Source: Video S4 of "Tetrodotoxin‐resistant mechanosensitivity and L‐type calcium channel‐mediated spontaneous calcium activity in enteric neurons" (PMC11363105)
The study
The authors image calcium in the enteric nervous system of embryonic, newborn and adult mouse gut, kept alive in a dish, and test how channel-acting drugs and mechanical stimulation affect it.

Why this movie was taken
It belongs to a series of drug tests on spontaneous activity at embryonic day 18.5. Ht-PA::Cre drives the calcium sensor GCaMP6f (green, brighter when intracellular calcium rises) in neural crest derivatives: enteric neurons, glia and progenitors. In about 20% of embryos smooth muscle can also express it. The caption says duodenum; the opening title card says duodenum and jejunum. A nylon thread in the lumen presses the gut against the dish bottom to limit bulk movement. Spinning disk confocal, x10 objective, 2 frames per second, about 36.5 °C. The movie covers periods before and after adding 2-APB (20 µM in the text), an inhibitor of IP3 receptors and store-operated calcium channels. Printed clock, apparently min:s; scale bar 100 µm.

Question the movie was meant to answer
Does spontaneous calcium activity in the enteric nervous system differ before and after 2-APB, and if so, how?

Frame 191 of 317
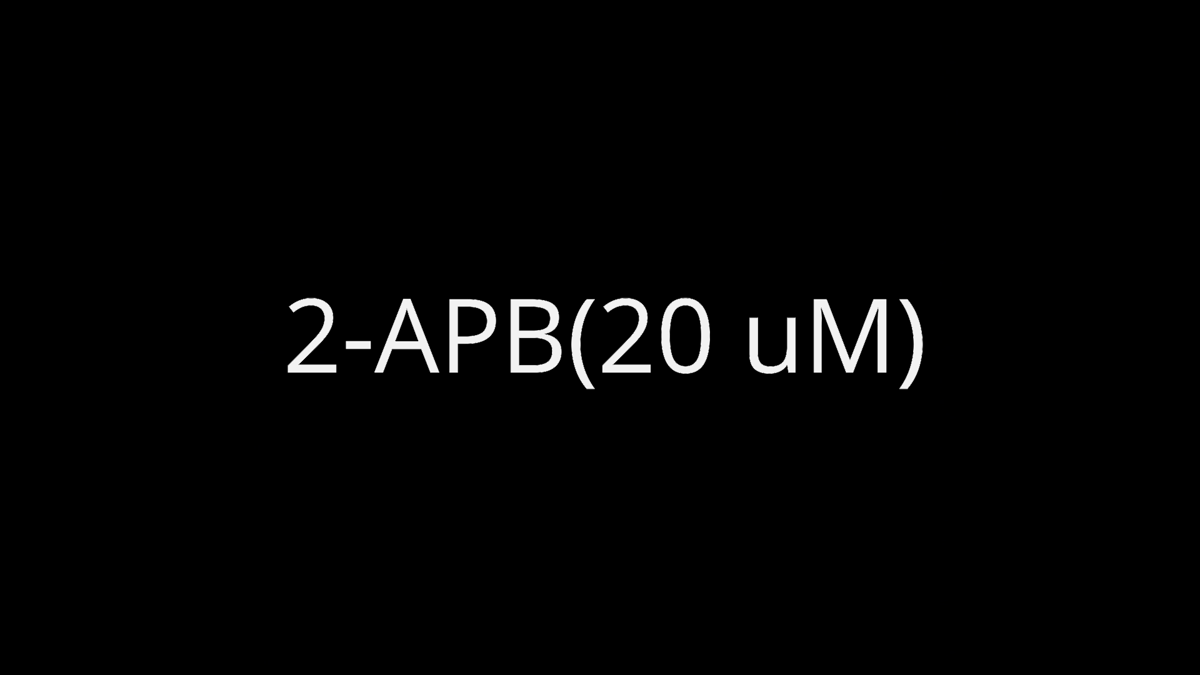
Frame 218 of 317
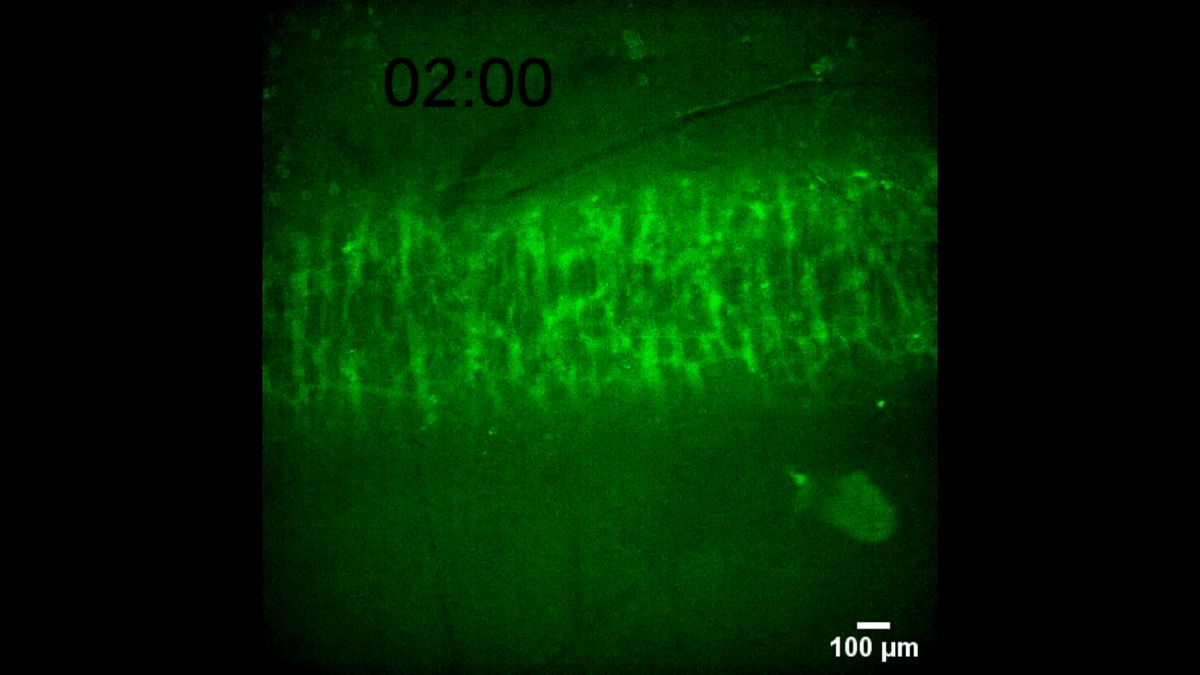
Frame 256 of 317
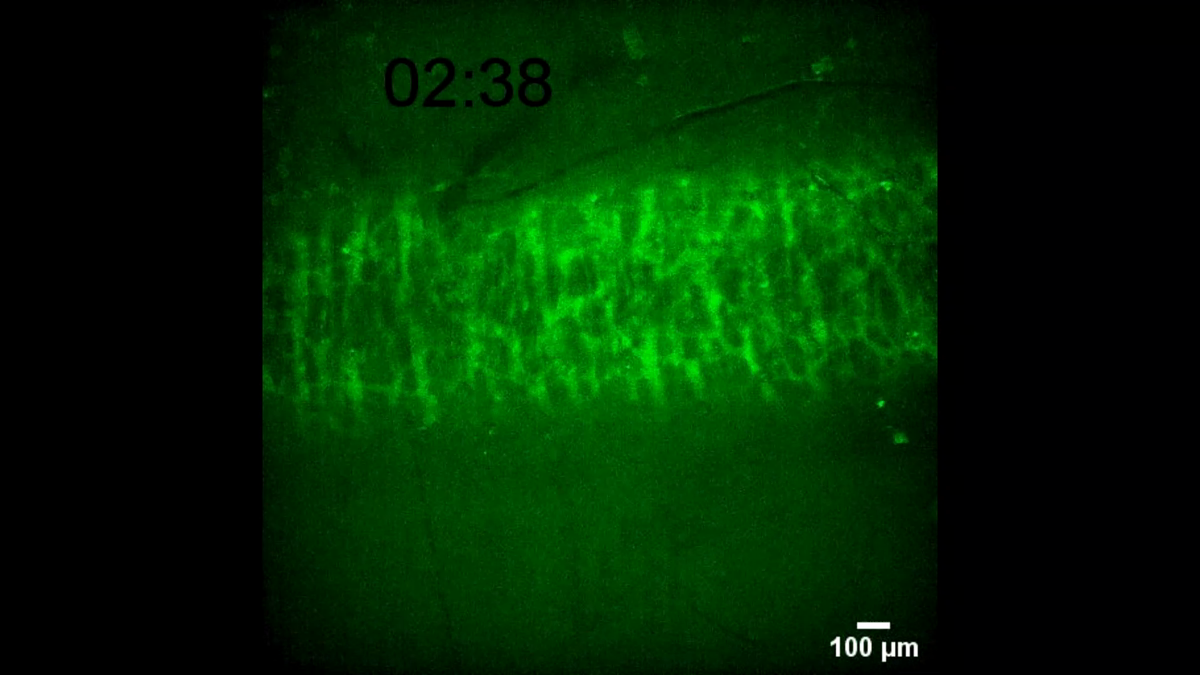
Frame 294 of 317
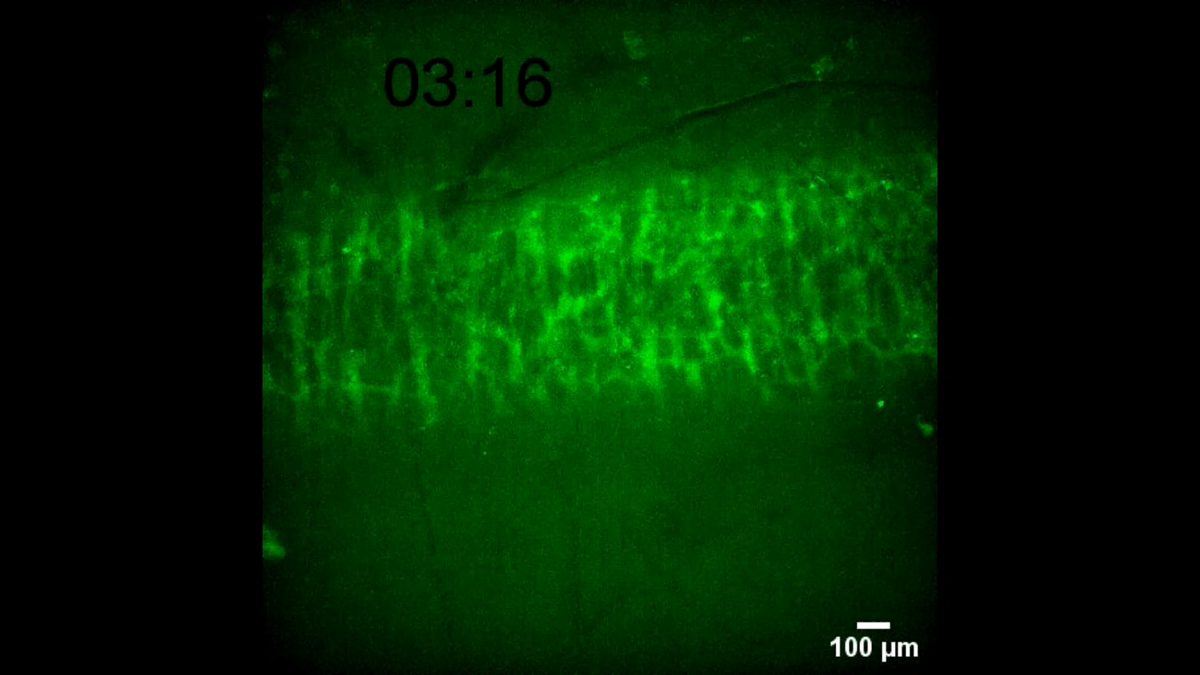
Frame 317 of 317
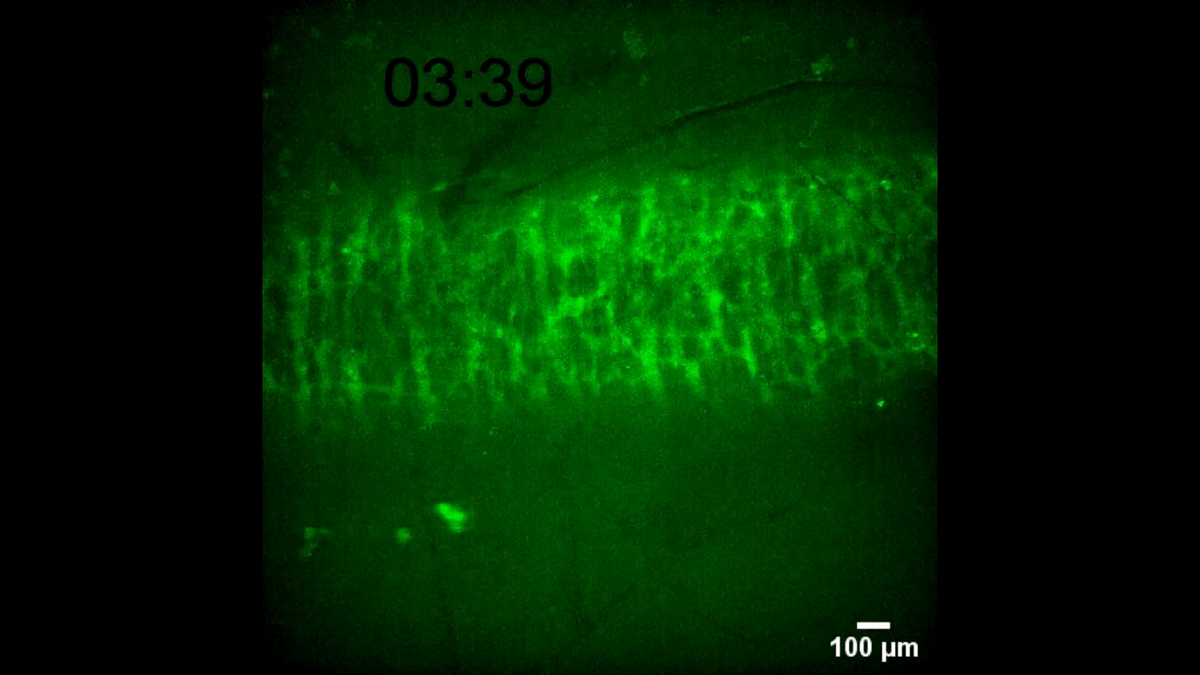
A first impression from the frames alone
A rhythmic wall movement travels along the gut in 2-APB and was not detected at baseline. Seen: ganglion tips shift or pass in and out of focus about every 27 s, in a sequence moving along the gut at roughly 100 µm/s by the printed clock. Baseline shows only slow lengthwise sliding. Inference: probably a propagating muscle contraction, perhaps released when tone fell, when neural or glial activity dropped, or when the gut's grip on the dish changed. It may equally have been present but hidden at baseline by a different pose or focus. A drug expected to depress calcium signalling and yet accompanied by clearer rhythmic movement is worth a second look.

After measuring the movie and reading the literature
Slow travelling gut-wall rocking in 2-APB
In one fetal mouse gut treated with 2-APB, one edge of the wall rocks about every 27 seconds (by the printed clock) in a slow travelling pattern that our test did not find before the drug, but nothing here shows that the drug caused it or that muscle drives it.

First, what is missing: this is one gut, with no vehicle, no washout and no second usable 2-APB recording. The tests that would show a drug effect or a muscle origin cannot be run on these files.

What is seen is narrower than the first reader wrote. In the 2-APB segment the ganglion tips along the lower edge brighten, dim and shift slightly about every 27 frames, or 27 s by the printed clock, for about three and a half cycles. About 18% of small tissue tiles follow this cycle, against none at baseline, and both halves of the segment carry it. It is mostly a change of focus or brightness: motion alone, injected into baseline, reproduces only 2% of tiles. The cycle is delayed from left to right over about 660 µm, giving 105-110 µm/s, but the delay vanishes further right and is poorly defined on the left, where lengthwise motion has an 18-frame period. The upper edge shows no such rhythm in displacement. Two of eight velocity traces beat noise at p<=0.05 and none survives correction.

Was it absent before? A quarter-size copy of the brightness modulation left a trace in baseline frames (1.1% of tiles against 0%), but the test is weak for pure motion. The gut changed pose between segments, and baseline has three lengthwise accelerations 27 frames apart, not significant (p=0.11-0.16). A hidden version of the same rhythm is therefore the leading alternative.

A travelling delay and an immobile spot in the field argue against stage drift, and published fetal gut waves have similar speed (PMC11458798). Muscle is the likelier driver, but that is inference; bath flow rocking a loose edge is not excluded. Other movies do not settle it. S5 shows no rhythm before or after nicardipine. S6 shows 6% of tiles near 27 s after nicardipine, spread to longer periods like drift, which warns that such tiles need not mean contraction. The S10 2-APB stretch is too short and is pinched.

The paper plots the fall in neural activity (Figure 2c); I found no 2-APB motility in the text read or in Figure 1, which shows that undrugged gut already alternates between motor patterns. Methods give 2 frames/s but the file advances 1 s per frame, so rate and speed may be wrong by two. What is left as new is one example of slow wall rocking in 20 µM 2-APB. Diameter maps before and after 2-APB or vehicle, then nicardipine, would test it.

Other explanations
1) The same rhythm at baseline, hidden by a different pose, grip or focus (about 0.38). For: the ganglion pattern and fold differ between segments; three baseline accelerations are 27 frames apart; the tile test is weak for pure motion. Against: those accelerations are not significant, and a quarter-size copy of the brightness modulation left a trace (1.1% against 0%), though only assuming the same focal pose.
2) Ordinary alternation of motor periods (about 0.22). For: Figure 1f shows undrugged E18.5 duodenum switching between high- and low-frequency periods (n=4/10), and each segment here is ~100 s. Against: published phases are faster than 2.2/min in the high periods; the low period is only given as <10/min.
3) 2-APB effect on tone, stores or neural input (about 0.12). For: timing. Against: one gut, no vehicle or washout, unknown delay.
4) Bath flow, bubbling or focus oscillation rocking a loose edge (about 0.26). For: debris shows flow in the 2-APB segment; signal is mostly focus and on one edge; upper edge is still. Against: debris goes one way in the frames viewed, the fixed spot is still in the plane, phase advances along tissue. Not excluded.
5) Display or splice artefact (about 0.02): no repeated frames in the analysed stretches.
Calcium signal in muscle or plexus adding to the edge brightness was not separated from focus.

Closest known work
PMC11458798 (opened by passage) is nearest: calcium waves in embryonic mouse gut muscle, ~3-8/min and ~50-360 µm/s, abolished by nifedipine. Same: slow propagating waves. Different: younger or cultured gut, muscle calcium rather than wall motion, no 2-APB result in the passages read. Left as new: only that one E18.5 gut shows a similar slow wall rhythm while in 20 µM 2-APB.
PMC11363105 (source, opened): alternating fast and slow circular contractions at E18.5, 11/min in TTX; no 2-APB motility found.
PMC7817771 (opened by passage): adult mouse intestine; blocking nerves removes clustering of myogenic waves but not the waves. No 2-APB passage found.
PMC8206791 (not opened, abstract only): muscle contractions shape fetal ganglia.

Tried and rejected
Went against the reading: upper edge shows no rhythm and the edges do not oppose each other; 0 of 8 velocity traces survive correction; left-middle period is 18 frames; motion alone injected into baseline reaches only 2.0% of tiles; 6.0% of tiles at 27 s in S6 after nicardipine and up to 7.6% at the longest periods in other segments.
Dropped methods: fixed-reference flow at baseline, swamped by the slide; per-column edge lags, too noisy for speed; automatic debris tracking, which locked on the scale bar; S3 diameter spectrum, spoiled by the title card. Checks and part of a check failed and give no evidence, except the four segments printed in a check. Baseline pulses were not called a rhythm (p=0.11-0.16). Searches for 2-APB with gut motility found no precedent but cover only open titles and abstracts.

